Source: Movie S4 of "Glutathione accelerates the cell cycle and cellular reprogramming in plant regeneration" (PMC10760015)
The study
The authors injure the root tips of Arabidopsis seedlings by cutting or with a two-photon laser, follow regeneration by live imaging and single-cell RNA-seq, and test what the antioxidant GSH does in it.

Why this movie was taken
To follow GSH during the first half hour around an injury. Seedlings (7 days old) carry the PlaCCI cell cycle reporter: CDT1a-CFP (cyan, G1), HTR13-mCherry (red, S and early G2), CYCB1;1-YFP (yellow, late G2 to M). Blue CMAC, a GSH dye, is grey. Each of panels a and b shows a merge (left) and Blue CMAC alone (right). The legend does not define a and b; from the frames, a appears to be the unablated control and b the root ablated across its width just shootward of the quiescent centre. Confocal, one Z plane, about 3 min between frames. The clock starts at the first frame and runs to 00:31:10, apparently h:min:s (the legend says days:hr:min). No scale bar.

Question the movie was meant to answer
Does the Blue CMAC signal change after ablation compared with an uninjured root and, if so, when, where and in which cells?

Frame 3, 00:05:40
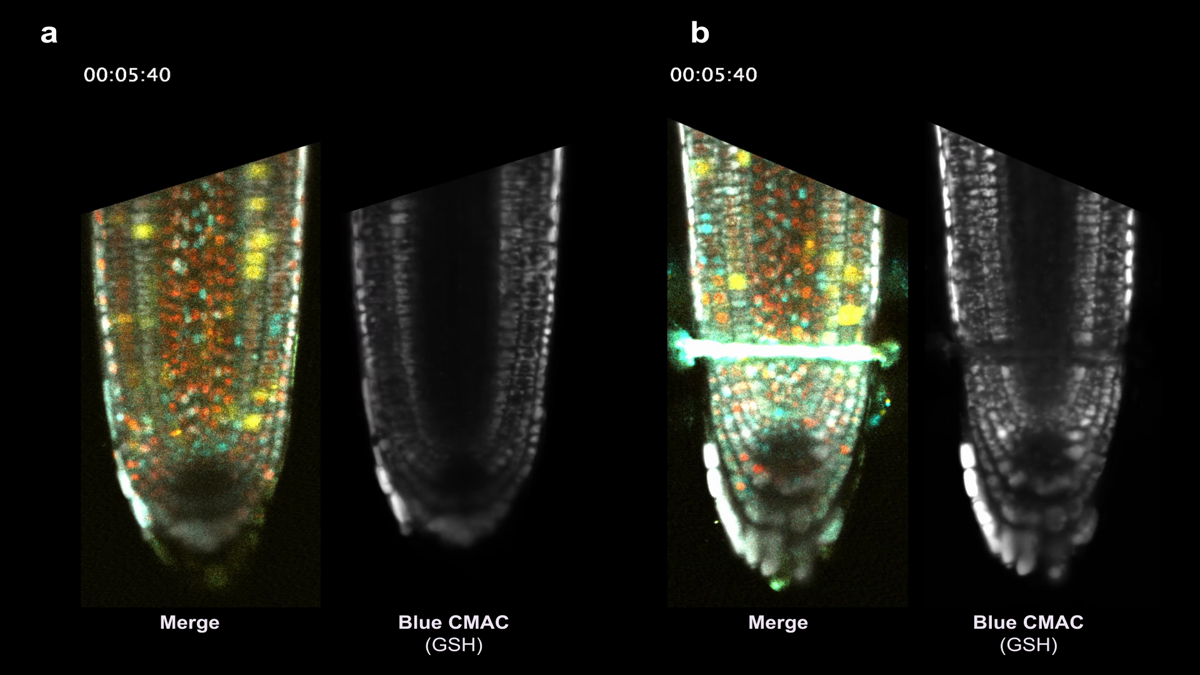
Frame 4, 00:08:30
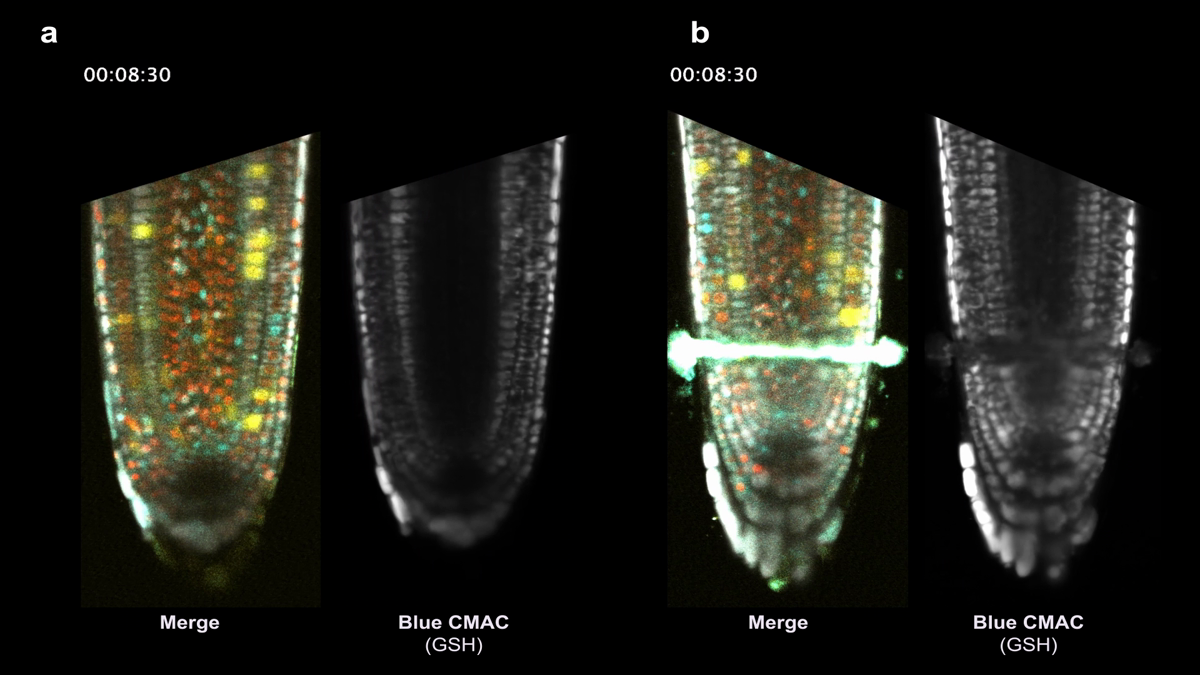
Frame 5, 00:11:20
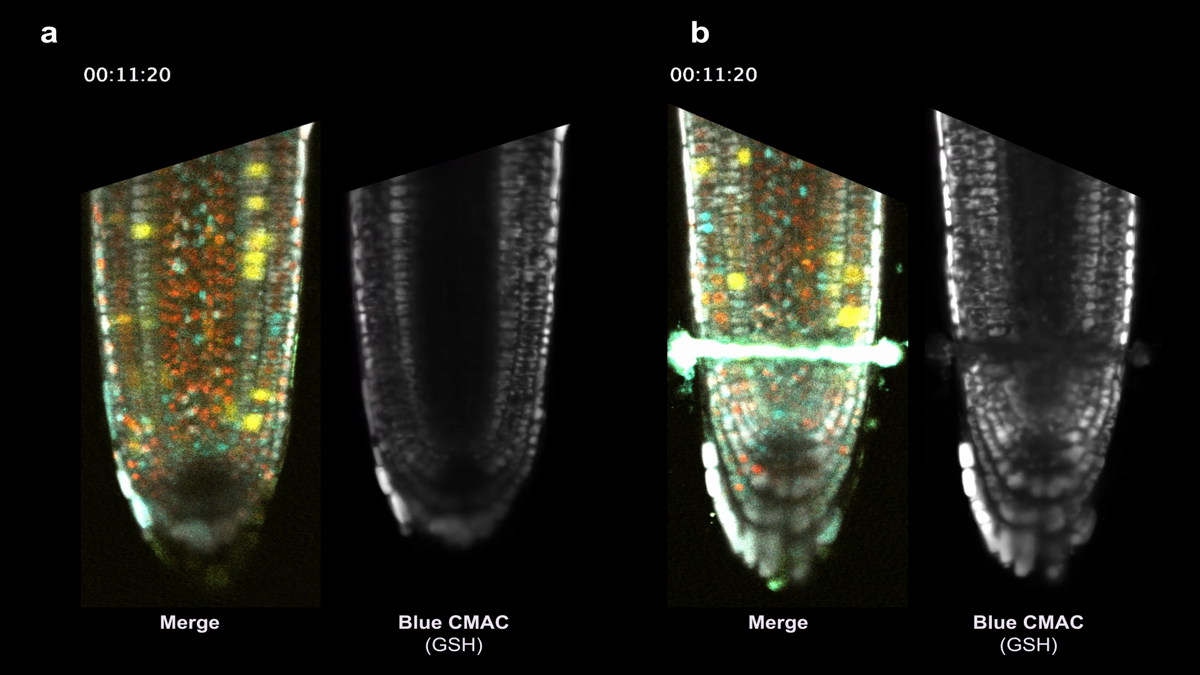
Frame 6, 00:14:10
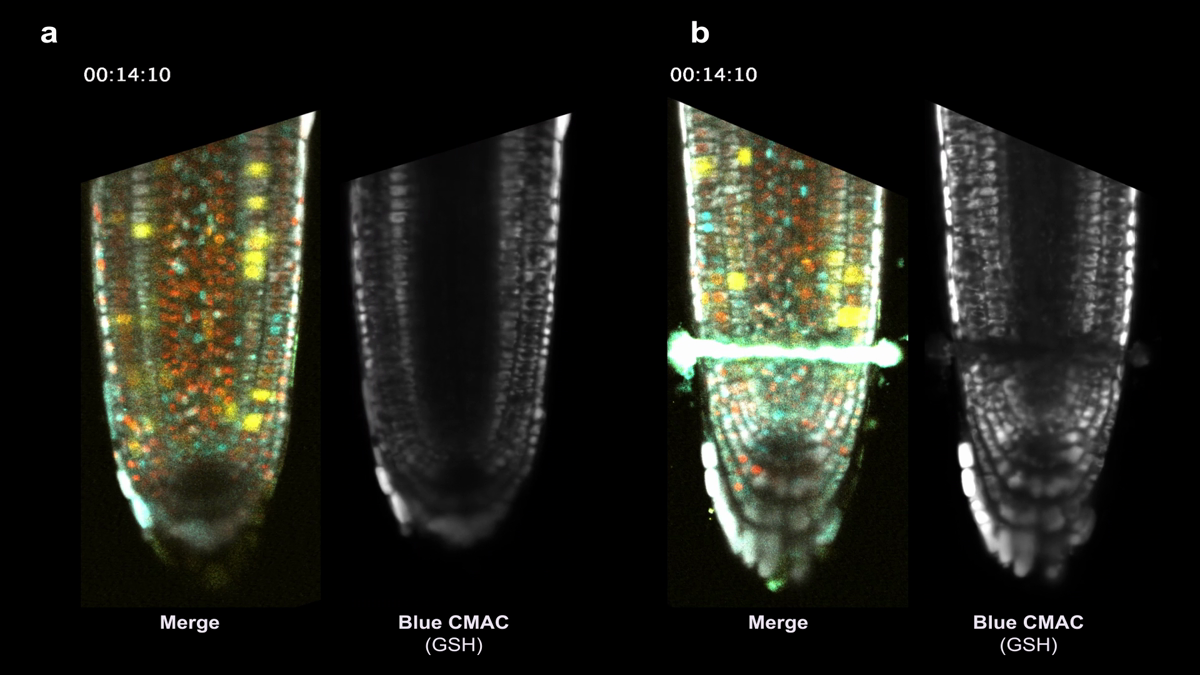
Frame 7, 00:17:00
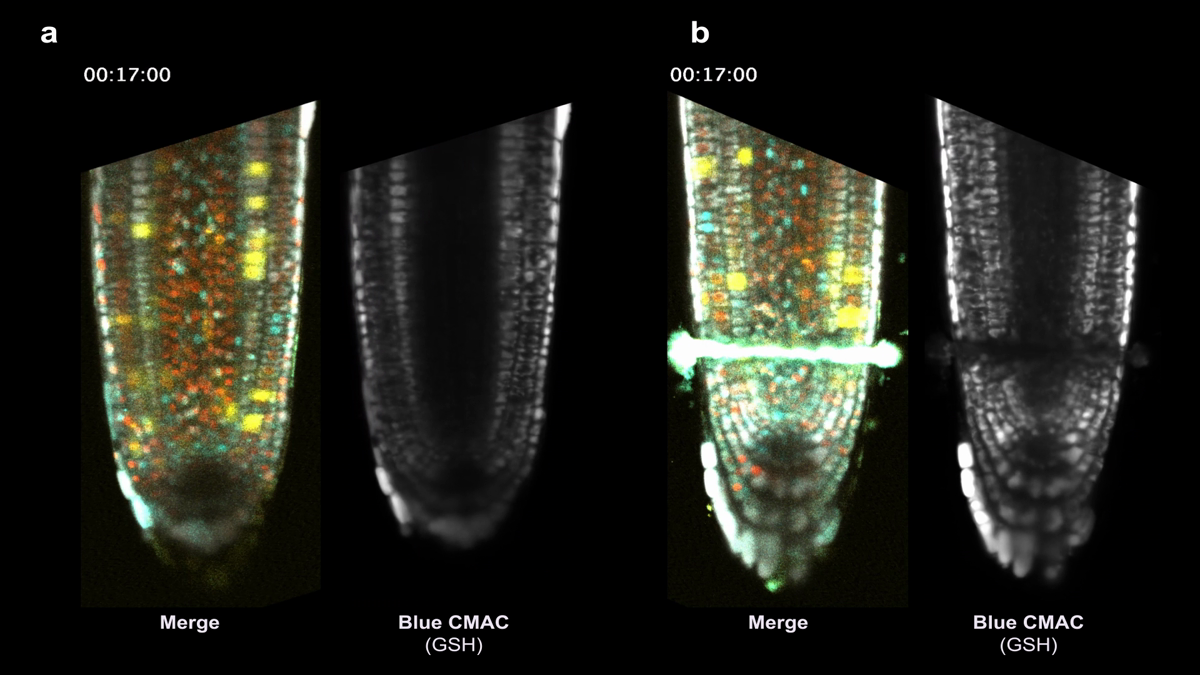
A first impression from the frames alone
Blue CMAC rises on both sides of the cut but lasts only in the severed tip. Seen: in the first frame after injury the stele on both sides is raised. The shootward haze peaks at frame 4 and returns close to its start, while the isolated tip stays raised (about 1.4 to 1.6 times in the stele in the notes) and cells around the QC resolve as a bright cup. The uninjured root only drifts up. Inference: the severed tip may behave as a symplastic dead end that keeps GSH or its conjugate, while the shootward stele dilutes its share into longer files. Active movement from ground tissue or local conjugation in the tip would look similar. The onset, under about 3 minutes, is probably too fast to need new gene expression. Leaked dye and tissue displacement are serious alternatives.

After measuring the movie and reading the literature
Wound dye pulse clears slower in severed tip
When a laser cut across a plant root tip, a dye used to report the antioxidant glutathione brightened in the core on both sides within minutes and faded on both sides, more slowly in the cut-off tip than just above the cut, in the one root filmed.

This rests on 1 ablated root, 1 plane and 1 uninjured root. None of the 3 other movies carries the dye. Replicates, z-stacks and an inert tracer, which the claim needs, are missing, so the mechanism is untested.

Cutting a root tip with a laser separates the old stem cell niche from the tissue that will rebuild it. The source paper reports that a glutathione dye surges in nuclei just above the cut. The first reader noticed that it brightens on both sides and lasts only in the severed tip. The first half is right; the second is overstated.

In the first frame after injury the pale stele brightens on both sides, and by the next it has doubled next to the cut in both. The uninjured root changes by about 3% or less. The stele also bulges toward the wound from both sides, so fixed regions hold different cells before and after. Following the nuclear pattern still leaves a 1.4-1.7-fold tip rise, and simulated in-plane blur is too weak to create it.

Both sides then fade. In 6 of 6 distance-matched (overlapping) bands the tip keeps more of its peak excess at frame 8. By the end, tip stele next to the cut is back to its start. Deeper stele is only 6-12% above control drift, and the whole tip is slightly below it, which speaks against a sealed compartment. The stele-to-outer ratio, which ignores gain drift, does end about 17% up in the tip and 16% down shootward.

Some measurements go against slower tip decay. In raw intensity, 2 of 4 followed tip strips lose more from frame 4 to 12 than all 3 valid shootward strips; only one shootward half-life could be fitted. Stele far shootward also stays bright to frame 8.

That far stele peaks at frame 7, three frames after stele near the cut, which fits spread along long files. But most of its step is already there at frame 4, when the root is out of focus, and the summed excess vanishes instead of being conserved. Blue debris outside the root suggests released dye.

The paper reports the shootward nuclear pulse, plots it at one early time from two roots, and already proposes release from lysed cells or movement from ground tissue. Figs 4, 7 and S8-S10 do not treat the severed tip in this half hour. What is left as new is its slower fade, in one root.

Best guess, 45%: released or redistributed conjugate clears more slowly from a short stump. Displacement out of the plane is the main rival.

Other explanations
(a) Tissue displacement or change of plane, about 30% as main cause of the late difference. For: stele nuclei move toward the wound and stop matching (r 0.94 to 0.13-0.44), while left ground tissue and cap still match; frame 4 is defocused; low tip stele narrows (32→18 px). Against as sole cause: following cells leaves a 1.4-1.7x early tip rise; blurring frame 2 to equal softness raises the core about 1%, a 30% wide haze 5-17%. Movement out of the plane cannot be tested with one plane.
(b) Gain or staining drift: real (20% in the control) and removes most of the endpoint excess; does not explain the step or the stele/outer ratio. The control's drift may not apply exactly to root b.
(c) Active transfer from ground tissue through plasmodesmata (authors' model), about 15%: compatible; but ground tissue near the wound rises by up to about 37% raw at frames 3-4 rather than falling.
(d) New conjugation from dye in the medium (10 uM), damage-altered optics or bleaching, about 10%: not separable.
Strict dead-end trapping is not supported: the tip total falls.

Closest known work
PMC10760015 (source, opened; nearest): the same early CMAC burst, above the cut, in nuclei, at 3 and 30 min. Left as new: only the rise and slower fade in the severed tip, in 1 root.
PMC12187931 (opened for keywords): laser ablation of Arabidopsis roots sets off local Ca2+ waves; its introduction cites diffusion and bulk flow of amino acids as regulating such waves. Same kind of wound spread; different signal, no GSH dye in the passages read.
PMC6900583 (opened, only header and abstract returned): review of root laser ablation; GSH not mentioned there.
PMC7132777 (not opened; abstract): auxin flux through plasmodesmata in the root tip; no wound.
PMC3925825 (not opened): review of plasmodesmata and symplastic domains.
Seven searches, of titles and abstracts only, returned no paper on lopsided GSH-dye decay across a root wound.

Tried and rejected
Strict retention in the tip: rejected, total tip signal falls to 0.96 of start after drift correction. In-plane blur as the cause of the rise: too small. In-plane displacement as sole cause of the early tip rise: rejected by following material strips. Shootward strips nearest the cut match poorly (r 0.23-0.40), so those values are by position only. One strip in a check ('shoot 180') is invalid because its window meets the crop edge at frame 1; not used. The most-shootward band in a check (156 px) has a doubtful baseline for the same reason, and the x3 right-edge value there is the crop edge. The exponential fit for rows 300-320 shootward failed (half-life 118 min, plateau -53), so no half-life is claimed for that side beyond one band.

